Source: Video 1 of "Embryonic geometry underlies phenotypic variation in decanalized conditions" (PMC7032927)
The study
The authors change the shape of Drosophila melanogaster embryos and ask how head-to-tail patterning and development respond, in otherwise normal embryos and in embryos with altered doses of the maternal gene bicoid. To change shape, they knock down the atypical cadherin Fat2 by RNAi only in the mother's follicle cells (tj>Gal4 driver), which surround and shape the growing egg. The eggs are shorter and rounder, but the embryo's own genes are not targeted.

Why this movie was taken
It is part of the basic description of the shape change, before bicoid is altered. Two living embryos are shown: wild type (top) and fat2RNAi (bottom). Imaging is wide field, in greyscale; no fluorescent marker is mentioned. Filming starts at the onset of gastrulation and covers the later stages of embryogenesis. Scale bar 100 µm. No clock is printed, and the frame interval and total duration are not given.

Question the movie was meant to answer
How does development of an embryo with altered shape compare with that of a wild-type embryo?

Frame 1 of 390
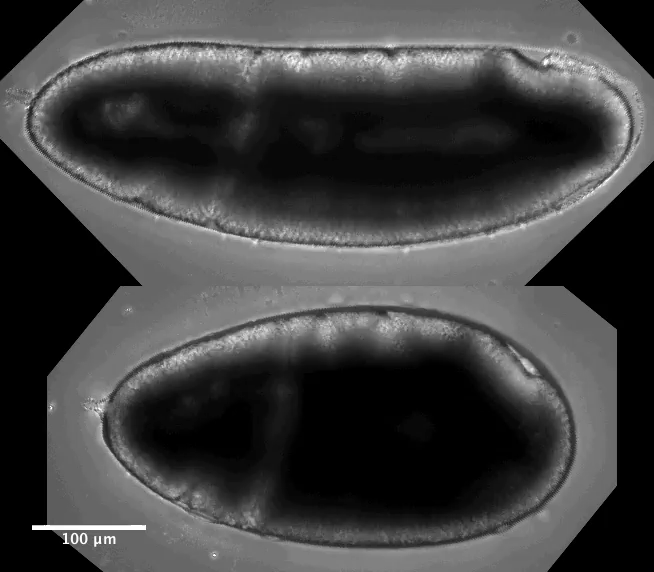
Each embryo has just become a single-layered epithelium wrapped around opaque yolk, and gastrulation is starting to fold that sheet. Earlier, maternal Bicoid forms a gradient from the head end, and gap and pair-rule genes turn it into positions that tell cells where to fold and which segments to make. Fat2 knockdown in the mother's follicle cells altered only the container: the lower embryo is about 410 by 210 µm, against roughly 530 by 180 µm for wild type. The test is whether a genetically untargeted embryo can pattern and build itself in that rounder space.

Heads lie toward the micropyle, with dorsal uppermost. Both embryos have begun the cephalic furrow, the infolding between head and trunk, seen as a pale band crossing the yolk. It sits about a third of the way from the head in each, so in absolute distance it is closer to the anterior pole in the short embryo, suggesting that position has scaled with length. Shallow dorsal folds indent both trunks, more closely spaced in fat2RNAi. At the rear, the posterior midgut plate has tilted dorsally, probably carrying the pole cells. Its indentation is deeper in wild type, which may be slightly ahead or simply viewed at another angle.

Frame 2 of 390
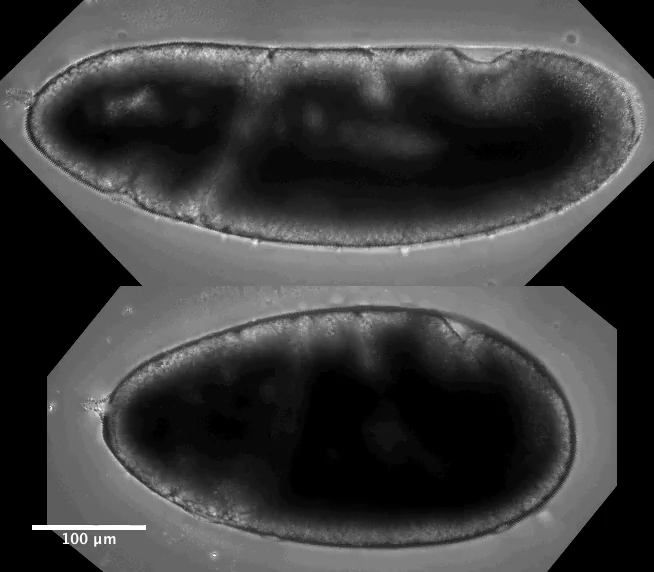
The germ band has begun extending in both embryos. Its rear end has rounded the posterior pole and is moving headward along the back, carrying the posterior midgut primordium with it. That depression has advanced about 50 µm in wild type and 60 µm in fat2RNAi, to roughly a quarter of egg length from the rear in both, so the short embryo is not clearly lagging.

In other work, ventrolateral cells drive this by intercalating, their polarized myosin II oriented by pair-rule genes, while the midgut plate constricts apically and pulls from the rear. Wild type's plate has sunk into a broad cup bulging into yolk; fat2RNAi shows a narrower notch, perhaps partly because of its orientation.

The posterior dorsal fold has deepened in both, and both dorsal folds in fat2RNAi have shifted headward, probably as dorsal tissue is compressed ahead of the germ band. Wild type's cephalic furrow now slants, its dorsal end displaced rearward.

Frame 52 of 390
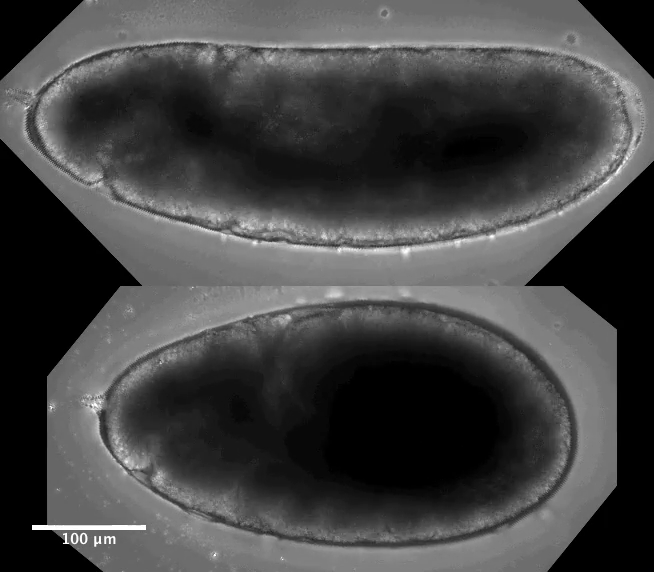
The germ band has driven through its fast phase of extension and now lies doubled back along the dorsal side in both embryos. In wild type its rear end raced headward at first, pushing the posterior midgut pocket before it as a conspicuous plug deep in the yolk, probably with pole cells inside. It then slowed sharply and crept to about a third of egg length from the head. The fat2RNAi germ band stopped at a similar relative position, though its deeper, darker yolk hides much of the pocket. A shorter embryo therefore needs less absolute extension, and its pace looks comparable.

The cephalic furrow and dorsal folds have largely disappeared, as expected for transient folds. In their place, both embryos have a new notch under the head, probably the stomodeum, the future foregut opening. Wild type's ventral surface has become uneven; dividing ectoderm or early segmental grooves could explain this, but single cells are not resolved.

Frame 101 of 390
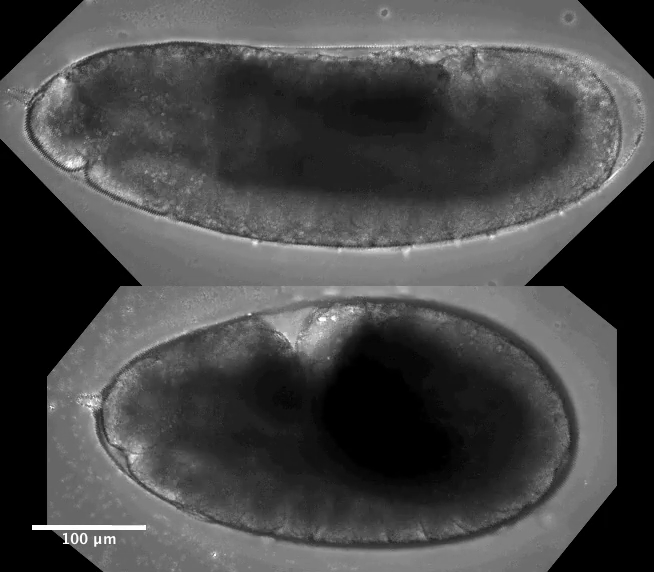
Wild type is now well into germ band retraction: the doubled-back trunk is unfolding, returning its tail toward the posterior pole. The tail hardly moved at first, then accelerated, ending about 70% of egg length from the head, a shift of roughly 200 µm. In other work, germ band cells change shape while the amnioserosa, a thin dorsal epithelium, helps pull the tail. That tissue is probably the translucent cover over yolk left where the tail has withdrawn.

The fat2RNAi embryo is retracting too, but behind wild type. A fluid-filled cleft opened in front of its tail late in the interval, then yolk bulged up behind the cleft, probably under amnioserosa, as the tail withdrew from about 40% to between 55 and 60% of egg length. Wild type's tail reached those positions several frames earlier, so this embryo lags modestly, although one pair cannot show that shape is the cause.

Regular ventral grooves, roughly 34 µm apart, show that fat2RNAi is dividing its trunk into segments. Wild type's ventral layer has thickened, probably with mesoderm and neural cells; its earlier unevenness soon smoothed out, arguing against segmental grooves.

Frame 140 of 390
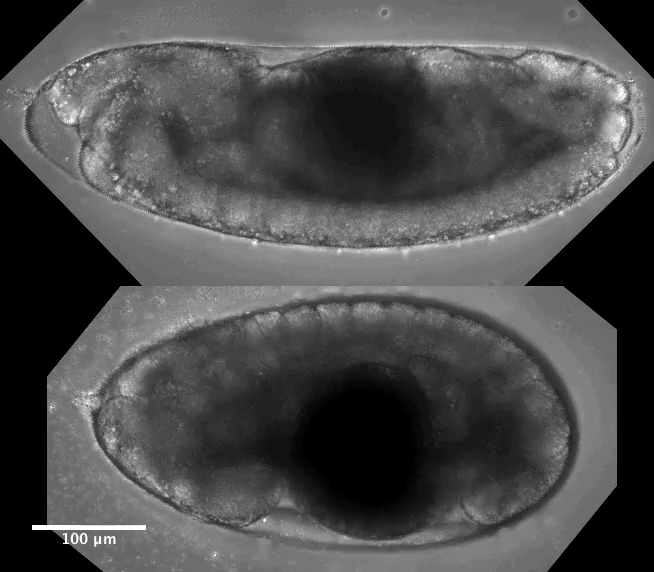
Both embryos have largely finished germ band retraction. The fat2RNAi tail, already partly withdrawn, moved on to about 77% of egg length from the head, against roughly 80% in wild type. It passed intermediate positions some 7–10 frames after wild type did. Their dorsal openings, about 160 and 225 µm, span similar fractions of egg length, so the endpoint appears to scale despite the modest lag. Amnioserosa probably covers the bulging yolk in both openings.

Segments scale as well. Ventral grooves in fat2RNAi drew together to about 27 µm as the tail withdrew; wild type's faint ventral ridges repeat every 36 µm or so. The ratio, about 0.75, is close to the ratio of egg lengths.

The fat2RNAi embryo has also rolled about its long axis, quickly and late: its scalloped, segmented ventral side now lies uppermost and its dorsal opening below. The shell and micropyle stayed put, so the embryo turned inside the shell. Its rounder cross-section may have made this easier, but the driving force is unknown.

Wild type's yolk has compacted centrally, probably as midgut primordia spread around it. Its head has pulled back from the shell, leaving a fluid-filled space as the head lobes rearrange, probably the start of head involution.

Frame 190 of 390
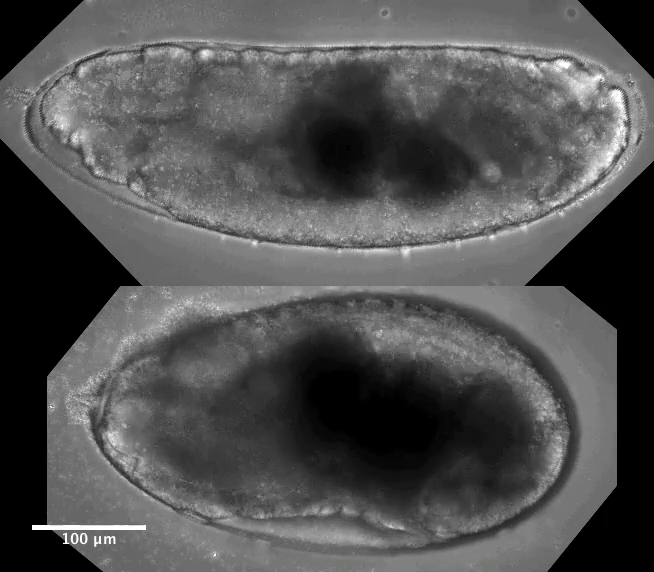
Both embryos appear to complete dorsal closure, sealing the yolk inside the body. In fat2RNAi the bulging yolk first draws away from the shell, then a scalloped, segmented epidermis replaces the smooth cover across the former opening. Wild type's dorsal gap fills over much the same period. In other work, amnioserosa cells constrict while the flanking epidermal edges, lined by an actin cable, advance and zip together; those cells are not resolved here. Both embryos close at nearly the same time, which supports the view that the fat2RNAi delay was temporary.

The midgut then starts to divide. A cleft cuts wild type's yolk into lobes, probably as visceral muscle, patterned by Hox genes, constricts the gut tube. The fat2RNAi yolk has only become elongated and notched, so it may be slightly behind, though its opacity could hide a cleft.

Wild type's head has reshaped and moved forward into the fluid space, leaving a gap of roughly 15 µm, probably as head involution proceeds.

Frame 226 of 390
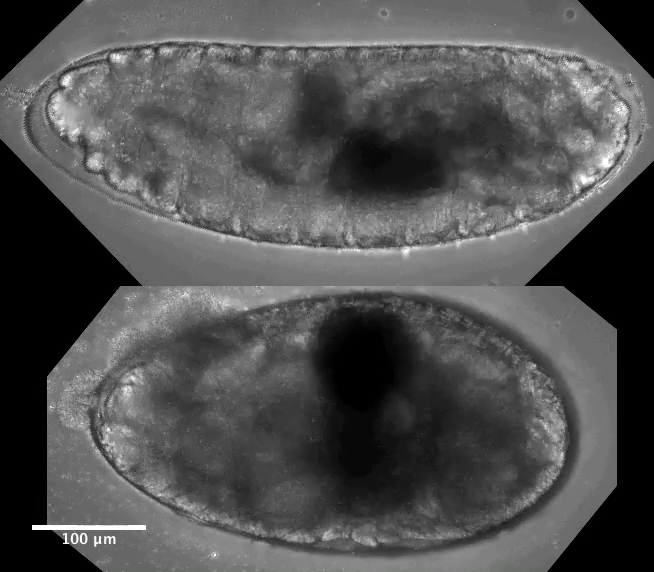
Both embryos are now dividing and coiling the midgut. In wild type, the two yolk lobes become a crooked chain: a paler dorsal arm, a dense ventral chamber about 100 µm long, and branches reaching forward and rearward, probably as visceral muscle deepens several constrictions. The fat2RNAi yolk first narrows at a waist, then separates into a dense rounded lobe about 75 µm wide and a fainter mass. It still forms chambers, slightly after wild type's first cleft.

Wild type's ventral nerve cord is condensing. Its blunt rear end becomes distinct and creeps headward; in other work, glia, hemocytes and neural activity contribute to this shortening. Ventral epidermal grooves about 50 µm apart have also sharpened. Near the end, the dense gut chamber suddenly loses its outline and regains it within a few frames, too fast and reversible for gut remodelling. This is probably the first body-wall twitch.

In fat2RNAi, the thick ventral band, probably nerve cord, disappears from the uppermost edge while yolk takes its place and the opposite fluid gap closes. The embryo has probably rolled again, so part of its yolk rearrangement may reflect the new view.

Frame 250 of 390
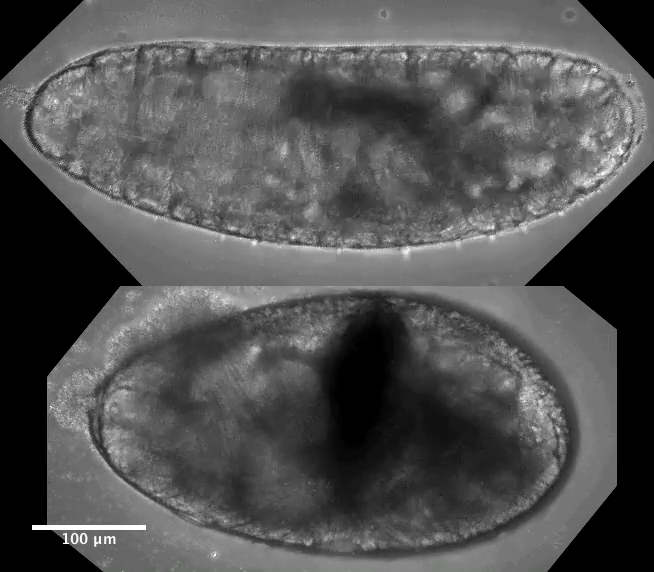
Wild type is now twitching repeatedly inside its shell, probably as newly innervated body-wall muscles begin to contract. Almost at once its nerve cord and dense midgut chamber drop out of profile, then return within a few frames. The same excursion recurs later, and the interval ends with the body turned again and the gut in an unfamiliar pattern. Much of the apparent yolk change is therefore a passing view, not gut remodelling. Rolling is not peculiar to fat2RNAi, which weakens my suggestion that a rounder cross-section favours it. Even so, wild type's brief, reversed turns differ from the lasting roll of fat2RNAi and may have another cause. In other work, peristaltic movements start slow and uncoordinated and mature late in embryogenesis (PMC3631234).

Across the same twitching period, wild type's head advances step by step and closes its roughly 20 µm fluid gap with the shell before the final turn. The body has shifted or stretched to fill it, perhaps through muscle activity or fluid uptake.

The fat2RNAi embryo shows no such turn. Its rounded yolk lobe slowly narrows to about 60 µm and lengthens across the body, consistent with visceral muscle squeezing a midgut chamber into a transverse loop.

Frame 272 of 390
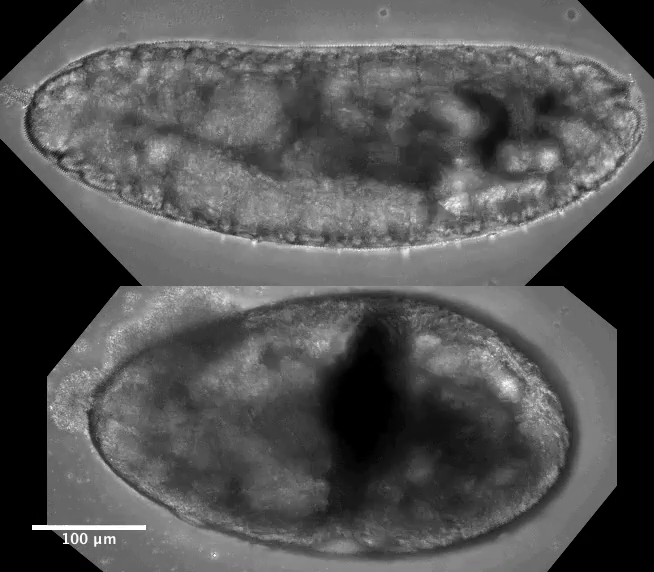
Wild type's body-wall muscles are now probably contracting repeatedly, so the embryo keeps rocking inside its shell. Its nerve cord and dense midgut chamber swing back into profile within a few frames, fade or blur, then return more than once. Such early movements are known from other work to begin without patterned neural input and become coordinated as motor circuits mature. The nerve cord ends about 65% of egg length from the head, but rocking makes any further condensation hard to measure. The bright, rounded bodies behind it could be Malpighian tubules or fat body.

The fat2RNAi embryo stays nearly still for most of the interval. Late on, its yolk lobe tapers toward the body wall and the scalloped rear epidermis becomes streaky. The combined change suggests body movement, perhaps the first twitches, rather than gut constriction alone. If so, visible movement starts about 50 frames after wild type's first twitch, though opaque yolk could hide earlier, smaller ones.

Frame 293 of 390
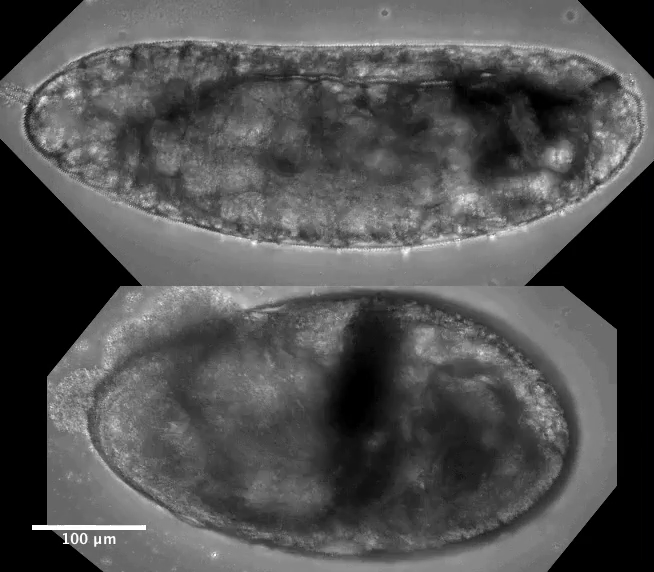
Wild type's tracheal system, the gas-exchange network, probably fills with gas. Early in the interval, between one image and the next, a long dorsal tube, almost certainly a dorsal trunk, appears as a sharply edged, wavy line about 5 µm wide, while the nerve cord and gut barely move. The dark rear tip, where a posterior spiracle is probably forming, then stands out, and within a few more frames fine dark branches show across the gut and nerve cord. Such sudden contrast through a branching network fits liquid being replaced by gas better than slow cuticle thickening or a roll. In other work, tracheae fill just before hatching and need differentiated body-wall muscles to do so (PMC4736026); wild type had already been twitching for some time. The trunk then repeatedly blurs and returns as muscles move the body.

The fat2RNAi embryo now moves in earnest. Its yolk lobe narrows somewhat and tilts back and forth, while a pale, curved gut loop becomes clearer behind it, which strengthens the case for muscle activity. No comparable trunk is visible, but dense yolk and orientation could hide one, so this does not establish a tracheal delay.

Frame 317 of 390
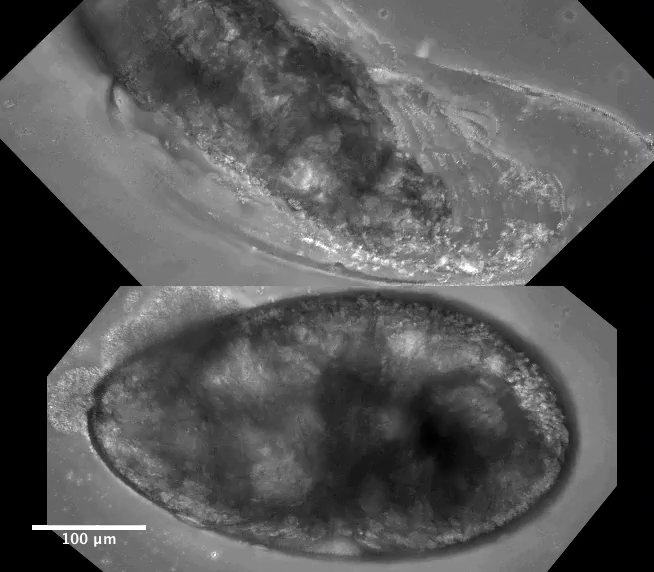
Wild type is hatching. Through most of the interval its muscles keep moving the body inside an intact shell, and the gas-filled tracheal trunk comes and goes from profile. Then, between one image and the next, the larva is caught on its way out: its dark body lies obliquely, extends beyond the old head end on the dorsal side, and its tapered rear still lies within the opened, displaced shell. In other work, a hatching larva uses head movements, mouth hooks and peristaltic waves to tear open the vitelline membrane; here the tearing itself fell between images. The speckled rows and folds around the rear could be denticle belts on larval cuticle, or wrinkled shell. Textured material had passed close outside the intact shell shortly before, probably another larva crawling by, but it had moved off while this embryo was still inside.

The fat2RNAi embryo remains enclosed. Its transverse yolk band persists at first, then loses density and breaks up, leaving most dense yolk nearer the rear. Midgut contraction or body rolling could do this. It will hatch later if it hatches, but one pair cannot tie that to shape.

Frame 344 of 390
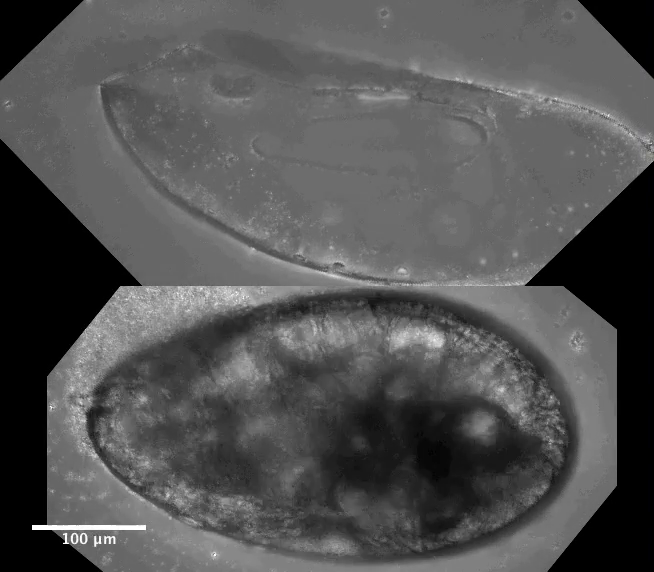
Wild type has finished hatching: almost at once its larva leaves the field, and the empty, angular vitelline membrane then stays essentially motionless. A distorted margin near the old head end may be the exit tear. Fine debris inside is probably material the larva left behind.

The fat2RNAi embryo remains enclosed but is clearly active. Its body wall repeatedly wrinkles and smooths, and fine streaks come and go beneath it, probably cuticle folds or muscle fibres as the body contracts and turns. The dense gut contents stay mainly in the rear half, while the pale pocket among them shrinks from roughly 60 to 30 µm, through gut contraction or a changed view. Dark, textured material that passes outside the head end midway is probably a crawling larva, of unknown origin. This embryo therefore hatches later than its wild-type partner, if it hatches, but its sustained movement argues against arrest.

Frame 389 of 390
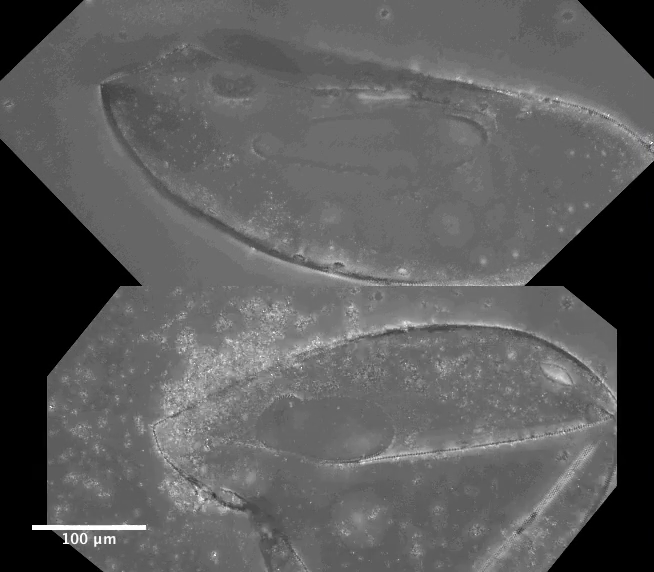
The fat2RNAi embryo hatches, completing embryogenesis in its rounder shell. Through most of the interval its larva keeps turning and contracting inside: fine body-wall texture, probably cuticle folds and muscle, comes and goes, while the dense gut contents shift and break up but stay mainly toward the rear. Then one image catches the larva outside, its dark body bent across one flank of the shell behind the old head end, while the rest of the shell is already empty. By the next image it has gone. Only a collapsed vitelline membrane remains, with straight folds or torn edges and its old head end displaced roughly 60 µm rearward. The tearing itself was not captured.

Hatching argues that this embryo built muscles, motor circuits and mouthparts able to open the shell, although the larva's segment pattern cannot be checked here. Wild type's shell stays empty and unchanged. The fat2RNAi embryo left about 68 frames later, roughly 20% longer from gastrulation. Much of that lag was already present when visible movement began, about 50 frames behind wild type, so trouble opening the shell need not explain it. Shape, opaque yolk hiding early twitches, or ordinary variation remain possible in a single pair.

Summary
A *Drosophila* embryo builds itself by folding and moving an epithelium around yolk, guided by positions set from maternal gradients. Here, a wild-type embryo and a shorter, rounder fat2RNAi embryo both completed this programme. Times are frame numbers, as no interval is given.

Cephalic furrows formed about a third of the way from the head in both (frame 1). The germ bands then extended, probably by cell intercalation and midgut pull, to about a third of egg length from the head (by 52). At 101, wild type's tail had retracted to about 70% of egg length and that of fat2RNAi to 55–60%, some 7–10 frames behind; both had largely finished by 140. Both dorsal openings closed between 140 and 190. The midguts divided into chambers by 226, probably through visceral muscle constriction. Movements, probably muscle-driven, began around 223 in wild type and became visible around 272 in fat2RNAi. Wild type's tracheae probably filled with gas around 275. Wild type was caught leaving its shell at 317, and fat2RNAi at 385, 68 frames later.

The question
The movie answers partly. The rounder embryo passes through the same visible sequence as wild type, and its furrow position (1), germ band extent (52) and dorsal opening (140) lie at similar fractions of egg length. Its ventral segments are also shorter: near the end of retraction (119–140) they repeat about every 27 µm, against about 36 µm in wild type, where the pattern is fainter. That ratio, about 0.75, matches the ratio of egg lengths, about 0.78. Both larvae were seen leaving their shells. Timing differs: fat2RNAi lags modestly at retraction, closes dorsally at nearly the same time, then moves visibly and hatches later. One pair cannot tie these lags to shape. Cell-level patterning, tracheae in fat2RNAi and larval quality remain unseen.

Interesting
1. The fat2RNAi delay is uneven: retraction lags by under 10 frames, dorsal closure is nearly synchronous, visible movement starts about 50 frames later and hatching 68 frames later, or about 20%. Most of the hatching lag therefore seems to arise between dorsal closure and first movement, before the shell must be opened, unless opaque yolk hid early twitches. I am confident of the hatching times, less so of movement onset, and not of the cause. Time many embryos at fixed temperature with a muscle calcium reporter, and time removal of the vitelline membrane.

2. The fat2RNAi embryo rolled inside its shell, mostly between 134 and 140, over 80 frames before wild type's first twitch. Unlike wild type's brief, reversed turns, this roll lasted. Tissue forces might turn a body less constrained by its rounder shell. The roll is fairly certain, but its link to shape is weak. Light-sheet imaging could measure roll frequency, and local laser cuts could test the force source.

3. Granular material built up outside the fat2RNAi head end, near the micropyle (101, 226, 293), but hardly around wild type. It could be microbial growth or leakage through an altered shell, and might itself affect development. Its growth is clear, its identity unknown. DNA staining, culture, antibiotics and dye-permeability tests could distinguish these.

